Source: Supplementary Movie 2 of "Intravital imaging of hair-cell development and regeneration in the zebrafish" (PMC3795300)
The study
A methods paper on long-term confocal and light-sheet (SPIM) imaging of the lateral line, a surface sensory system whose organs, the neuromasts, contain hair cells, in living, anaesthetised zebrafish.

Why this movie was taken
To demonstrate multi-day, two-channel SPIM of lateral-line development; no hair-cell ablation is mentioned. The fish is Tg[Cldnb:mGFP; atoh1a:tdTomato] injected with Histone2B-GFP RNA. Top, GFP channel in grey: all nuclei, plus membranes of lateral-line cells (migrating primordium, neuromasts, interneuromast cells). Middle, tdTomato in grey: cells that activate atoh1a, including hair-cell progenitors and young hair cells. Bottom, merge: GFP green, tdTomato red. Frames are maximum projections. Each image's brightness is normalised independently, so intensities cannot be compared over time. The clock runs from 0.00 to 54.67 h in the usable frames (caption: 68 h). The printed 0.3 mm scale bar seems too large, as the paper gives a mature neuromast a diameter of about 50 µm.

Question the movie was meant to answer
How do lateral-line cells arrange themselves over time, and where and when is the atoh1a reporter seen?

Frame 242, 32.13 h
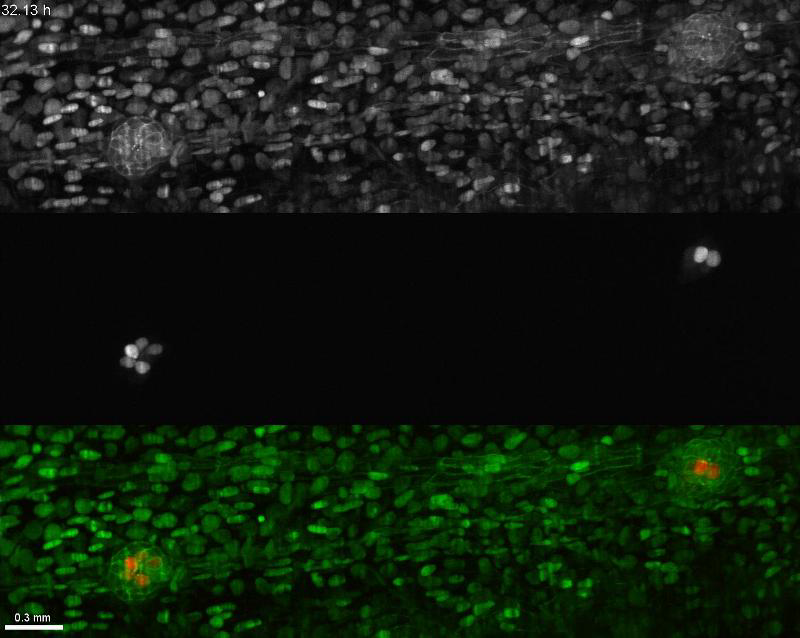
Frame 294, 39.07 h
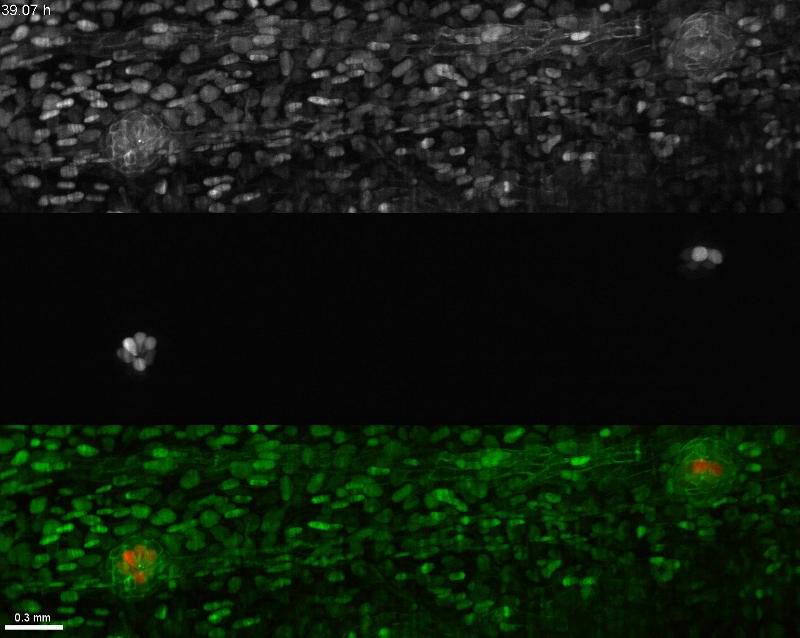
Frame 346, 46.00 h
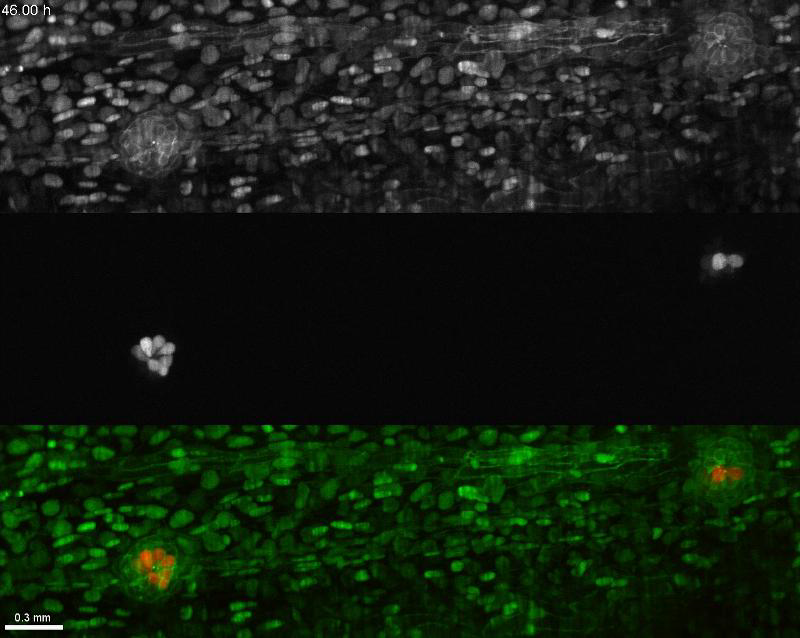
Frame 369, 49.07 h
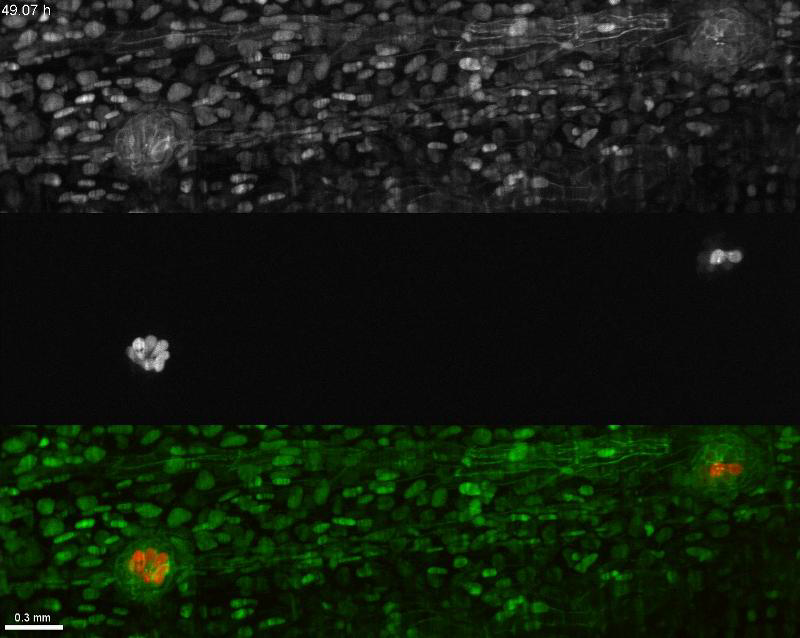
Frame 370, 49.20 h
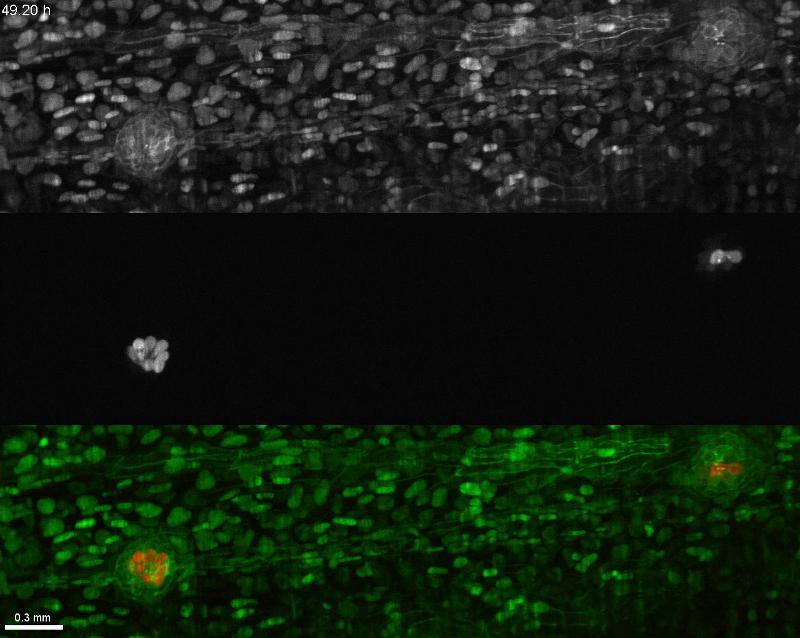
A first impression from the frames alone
Second-wave cells of the younger neuromast switch on and then plateau at low reporter level for over 15 h. Seen: about three dim bodies separate at 31-34 h, roughly double relative to the bright pair by about 38 h, then remain near a fifth of the brighter cell to the end. The older organ's second pair went from about a quarter to half of its brightest cell over a comparable 10 h. The comparison is a ratio within frames, so per-image normalisation alone does not explain it. A faint patch is already visible beside the pair from about 11 h. Inference: progenitors may be arrested between specification and differentiation, through stronger Notch signalling, fewer competent support cells, missing innervation, or anaesthesia and light stress late in imaging. The cells might also lie deeper.

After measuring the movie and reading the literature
Three dim cells in young organ never brighten
In the younger of two flow-sensing organs in one zebrafish, three faint cells beside the first hair-cell pair did not brighten for about 16 hours; the older organ had one similarly faint cell that seems to wait as long before brightening and another lineage that did not wait, so one fish cannot tell a normal pause from a block.

Two lateral-line organs are filmed in one fish. The older (NM1) builds a cluster of hair cells. The younger (NM2) shows one bright atoh1a-reporter pair and, from about 31-34 h, faint bodies beside it. The first reader proposed that these switched on and then stalled.

What cannot be tested comes first: there are no raw stacks, no hair-cell marker, no second fish and no frames after 54.67 h. The cause is therefore untested.

What is seen: three separate dim bodies, at 0.15-0.23 of the brighter NM2 cell, well above the 0.02 glow control. Their ratios rise about 1.4-1.5-fold by 38-41 h. After 37 h, 3 of 3 show zero or slightly negative slopes for about 17 h. The bright cell in the denominator is itself fading. By a rough background ruler the dim bodies keep 0.56-0.65 of their signal, and established NM1 cells 0.61-0.71. 'Plateau' therefore means not gaining on a fading neighbour.

Is that arrest? The older organ gives a divided answer. One NM1 dim body sits at 4-5 background units, the level of the NM2 bodies, for at least 14 h (frames 172-279) and perhaps 22 h; a body at that place then brightens about fourfold. Its continuity is only partly secured. An automatic search failed; a profile test found persistent signal above edge glow throughout, but narrower at frames 221-256. It was followed by eye in a crowded place. The other NM1 lineage, which made the second pair, rose from 1.6 to 15 units without holding at that level. In Movie 1, with another reporter in regeneration, 4 of 4 dim cells kept rising. A long dim wait is thus possible, at 1 of 2 NM1 lineages, but is not shown to be the rule.

NM2 also looks poorly late on: summed signal falls by about half while NM1 holds, and the bright pair becomes blotchy. A true stall remains a serious rival at about one in three. GFP at NM2 relative to NM1 falls only about 17%, too little to explain the dimness, but depth differences between neighbours stay untested.

Figure 6 of the source shows NM2's end state without discussing it. The nearest opened work finds atoh1a in central support cells before they divide, and Tomato-positive precursors have been filmed becoming hair-cell pairs. What is new is only the length of the wait in one fish. The best reading is a known low-atoh1a stage, observed until filming stopped; arrest is neither shown nor excluded.

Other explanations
1. True stall in NM2, from imaging stress, anaesthesia or local environment (about 33%). For: 0 of 3 bodies brighten; summed NM2 tomato falls about 55% in background units (9,278 to 4,216) while NM1 rises from 12,000 to 17,200 and then holds near 15,000-16,400; the bright pair becomes blotchy after about frame 370; 1 NM1 lineage shows no wait. Against: established NM1 cells fade as much as the dim bodies (0.61-0.71); NM1 keeps adding cells in the same fish and light; one NM1 body seems to wait as long.
2. Depth or illumination loss (about 10%). For: GFP at NM2 relative to NM1 falls from 0.94 to 0.78-0.82. Against: a shared loss cancels in within-organ ratios and is too small for a fivefold dimness. Depth differences between neighbours are untestable in a projection.
3. Support cells or failed progenitors with weak reporter (about 7%). For: faint ventral NM1 bodies never brighten (tracks 8, 9, 14, 17). Against: those are dimmer (0.02-0.07).
4. Glow from the pair: rejected (0.013-0.024 against 0.15-0.23).
Notch signalling, support-cell competence and innervation: not testable here.

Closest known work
Nearest opened: PMC6363392 (passages): atoh1a is present in non-cycling central support cells before they proliferate, then in cycling progenitors and young hair cells. Same low-before-high order; differs in using transcriptomes, without waiting times of individual cells.
PMC7250571 (passages): atoh1a:TdTomato marks likely precursors (ET4-negative, sox2-negative), and one Tomato-positive cell is filmed becoming two hair cells. Same reporter type; after damage, no plateau timed.
PMC3795300 (source): weakly labelled progenitors and sequential pairs; no waiting times.
PMC7806267 (passages): about 8 h from detectable myo6b signal to polarised hair cells; times the later phase.
PMC4441055 (passages): functional maturity by 18 h after mitosis.
PMC7612129 (passages): afferents needed for timely regeneration.
PMC6433462, PMC5903862: abstracts only.
Left as new: only the waiting times, 3 bodies in NM2 without release in about 17 h and 1 probable NM1 body released after 14 h or more.

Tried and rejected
Glow: rejected by opposite-side controls. Noise as absolute ruler: rejected, compression flattens it. Fixed-offset measurement of the NM1 dim body: gave 0.8-2.6 units for frames 221-280, judged to have missed the cell; hand-set positions gave 4.0-5.3. Automatic path search for the same body: failed, locked onto cell 11. Profile test: signal persists but narrows at frames 221-256. The automatic LL track in a check merged with the fainter far body; re-measured in checks. No NM2 mitosis found in projections. The idea that a long wait is the rule in NM1: not upheld, 1 of 2 lineages.

